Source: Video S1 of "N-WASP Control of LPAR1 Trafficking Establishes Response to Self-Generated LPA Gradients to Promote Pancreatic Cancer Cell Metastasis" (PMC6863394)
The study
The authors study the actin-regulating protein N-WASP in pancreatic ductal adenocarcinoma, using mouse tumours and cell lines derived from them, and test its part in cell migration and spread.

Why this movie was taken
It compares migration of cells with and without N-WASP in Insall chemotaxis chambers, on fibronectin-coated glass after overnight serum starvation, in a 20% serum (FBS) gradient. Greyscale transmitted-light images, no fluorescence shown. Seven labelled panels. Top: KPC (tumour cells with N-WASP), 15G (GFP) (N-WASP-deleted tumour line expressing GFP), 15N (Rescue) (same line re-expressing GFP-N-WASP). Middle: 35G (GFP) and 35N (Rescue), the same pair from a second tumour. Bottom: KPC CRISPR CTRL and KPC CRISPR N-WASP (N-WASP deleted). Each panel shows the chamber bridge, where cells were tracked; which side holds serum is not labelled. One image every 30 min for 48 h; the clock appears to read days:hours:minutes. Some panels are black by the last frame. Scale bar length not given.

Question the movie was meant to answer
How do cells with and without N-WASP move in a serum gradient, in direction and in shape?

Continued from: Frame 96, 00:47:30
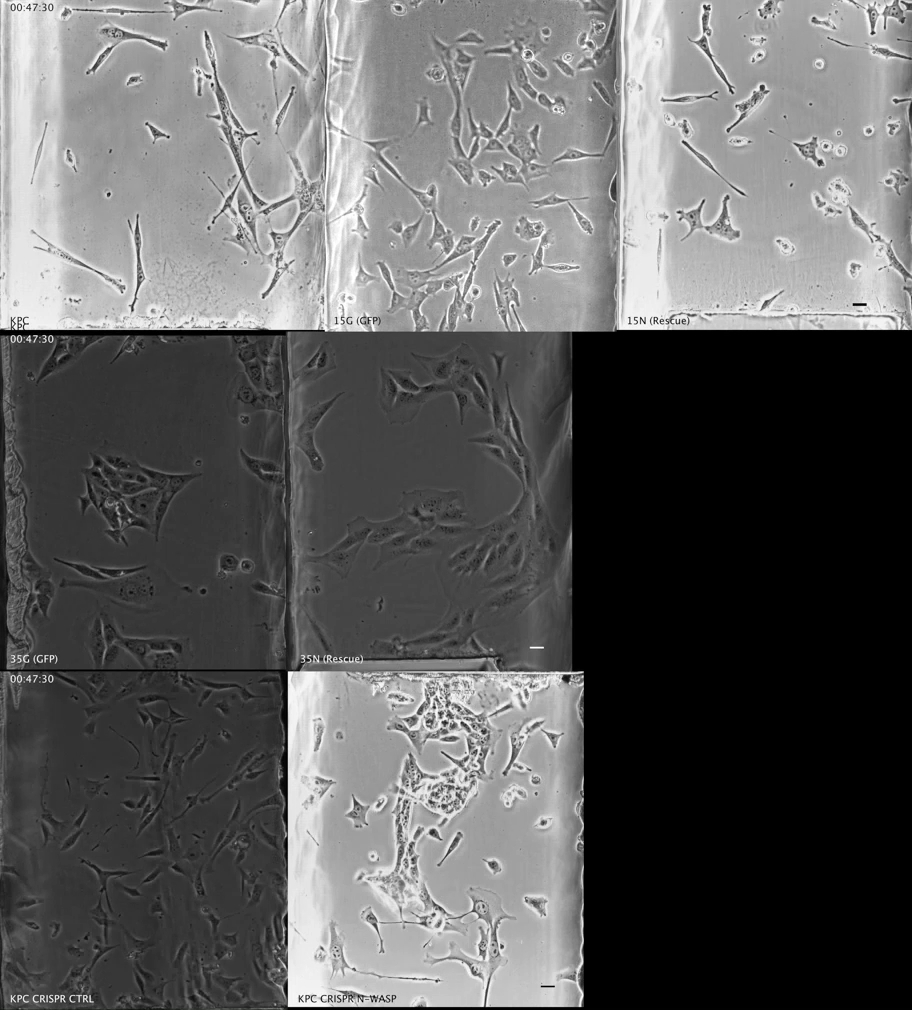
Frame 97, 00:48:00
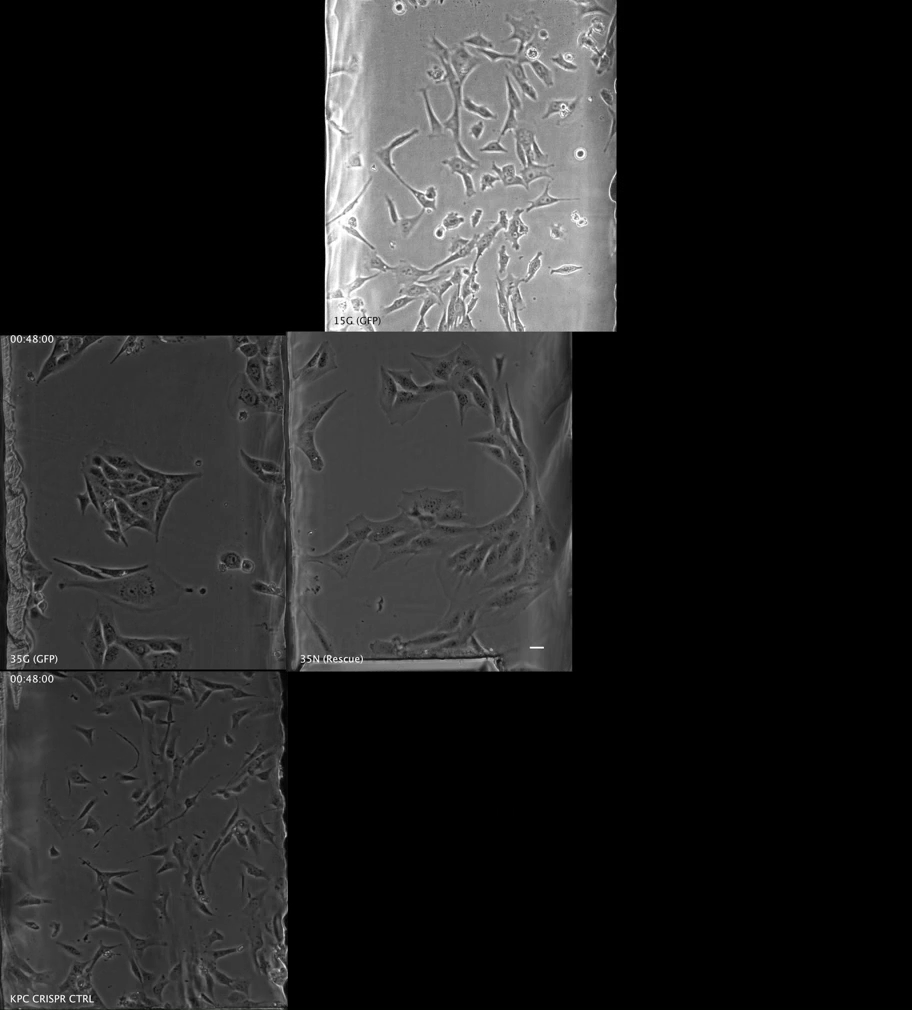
The N-WASP-deleted 15G cells are still rebuilding their contacts at the last time point. The cell that stretched in from the left edge now bends into an L, with a new arm toward the middle of the bridge and a thin strand still linking it to a neighbour. The mid-bridge network loosens into smaller groups, while a chain forms toward the lower edge. Fast protrusion and detachment thus persist without N-WASP, probably using WAVE-driven actin and myosin contraction.

In 35G, the island holds together but puts out a thin, flat lamella at its upper left, and its refractile patch shrinks, which may be a rounded cell re-spreading. 35N barely changes. CRISPR CTRL cells shift individually, with mixed headings.

KPC, 15N and CRISPR N-WASP are black because their recordings have ended, so no final genotype comparison is possible there. By eye, crawling and shape change clearly survive N-WASP loss, but any steering defect needs tracking and a known serum side.

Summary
Pancreatic tumour cells crawl by coupling actin protrusion and integrin grip on fibronectin to rear contraction, generally driven by myosin II. A serum gradient can bias this cycle. At 00:00 the cells were sparse and unaligned. By 07:30, cells with and without N-WASP were crawling, so N-WASP is not required for basic movement; WAVE-driven actin probably suffices.

Cells in KPC, 15N and CRISPR N-WASP trailed long anchored processes at 13:30. N-WASP-deleted cells let go both ways: one tore its tail at 05:00, one lost it around 17:00 and another tore free at 38:00; a KPC cell also tore its tail around 37:30. Much rounding was division. One CRISPR N-WASP cell divided at 21:00, and a daughter divided again around 36:30; a 15N rescue cell divided around 30:00. Other rounded cells re-spread late or broke down.

15G cells became numerous, through entry and probably division, and repeatedly built and broke networks up to 48:00. 35G and 35N cells moved little and became cohesive; 35N formed broad joined groups by 33:30. KPC, 15N and CRISPR N-WASP recordings had ended by 48:00.

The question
The movie answers this partly. For motility, it shows clearly that cells lacking N-WASP still crawl, elongate, detach and divide. Within each tumour pair, speed hardly depends on N-WASP: tracked 15G and 15N cells travel about equally far in two hours, and 35G and 35N cells only about a quarter to a third as far.

For shape, it finds no consistent signature of N-WASP loss. KPC cells are often long spindles, whereas many CRISPR N-WASP cells are compact at 42:30. However, many 15N rescue cells are compact too, and 15G cells elongate well.

For direction, it gives a hint but no answer. Over the first 15.5 hours, 11 of 14 tracked 15N segments ended clearly further right, against 1 of 16 in CRISPR N-WASP, a few of which were debris or bubbles. KPC, which has N-WASP, was mixed (9 right, 5 left), and 15G gave too few tracks. The 15N bias faded later, and 35G and 35N showed none. The serum side is unlabelled, and entry, division and contact confuse net movement.

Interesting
1. Tumour of origin may outweigh N-WASP in setting cohesion and speed. 35G and 35N cells stay grouped and slow, while 15G and 15N cells are more dynamic. This could reflect cadherin or epithelial–mesenchymal state. I am fairly sure of the difference, not the cause, since each line has one panel. Test: stain E-cadherin and vimentin, disrupt junctions, and repeat with more tumours.

2. Compact, refractile cells are common late in 15N and CRISPR N-WASP. Some are in mitosis and re-spread within an hour or two, but several 15N cells stay round for hours, too long for an ordinary division. They could be stressed, dying or weakly attached. I am fairly sure there is more than one cause. Test: image a histone marker with a caspase reporter, then vary serum and fibronectin.

3. One very large, flat 35G cell may be the product of failed cytokinesis. The cell rounded at 32:00, pinched at 32:30 and formed two bodies, but their border vanished by 36:30 and two nuclei seem to share one outline to 48:00. I have moderate confidence, because one daughter could overlie the other, and it is a single cell; other N-WASP-deleted cells divided normally. Test: label membrane and DNA, and count binucleate cells across N-WASP-deleted and rescue lines.

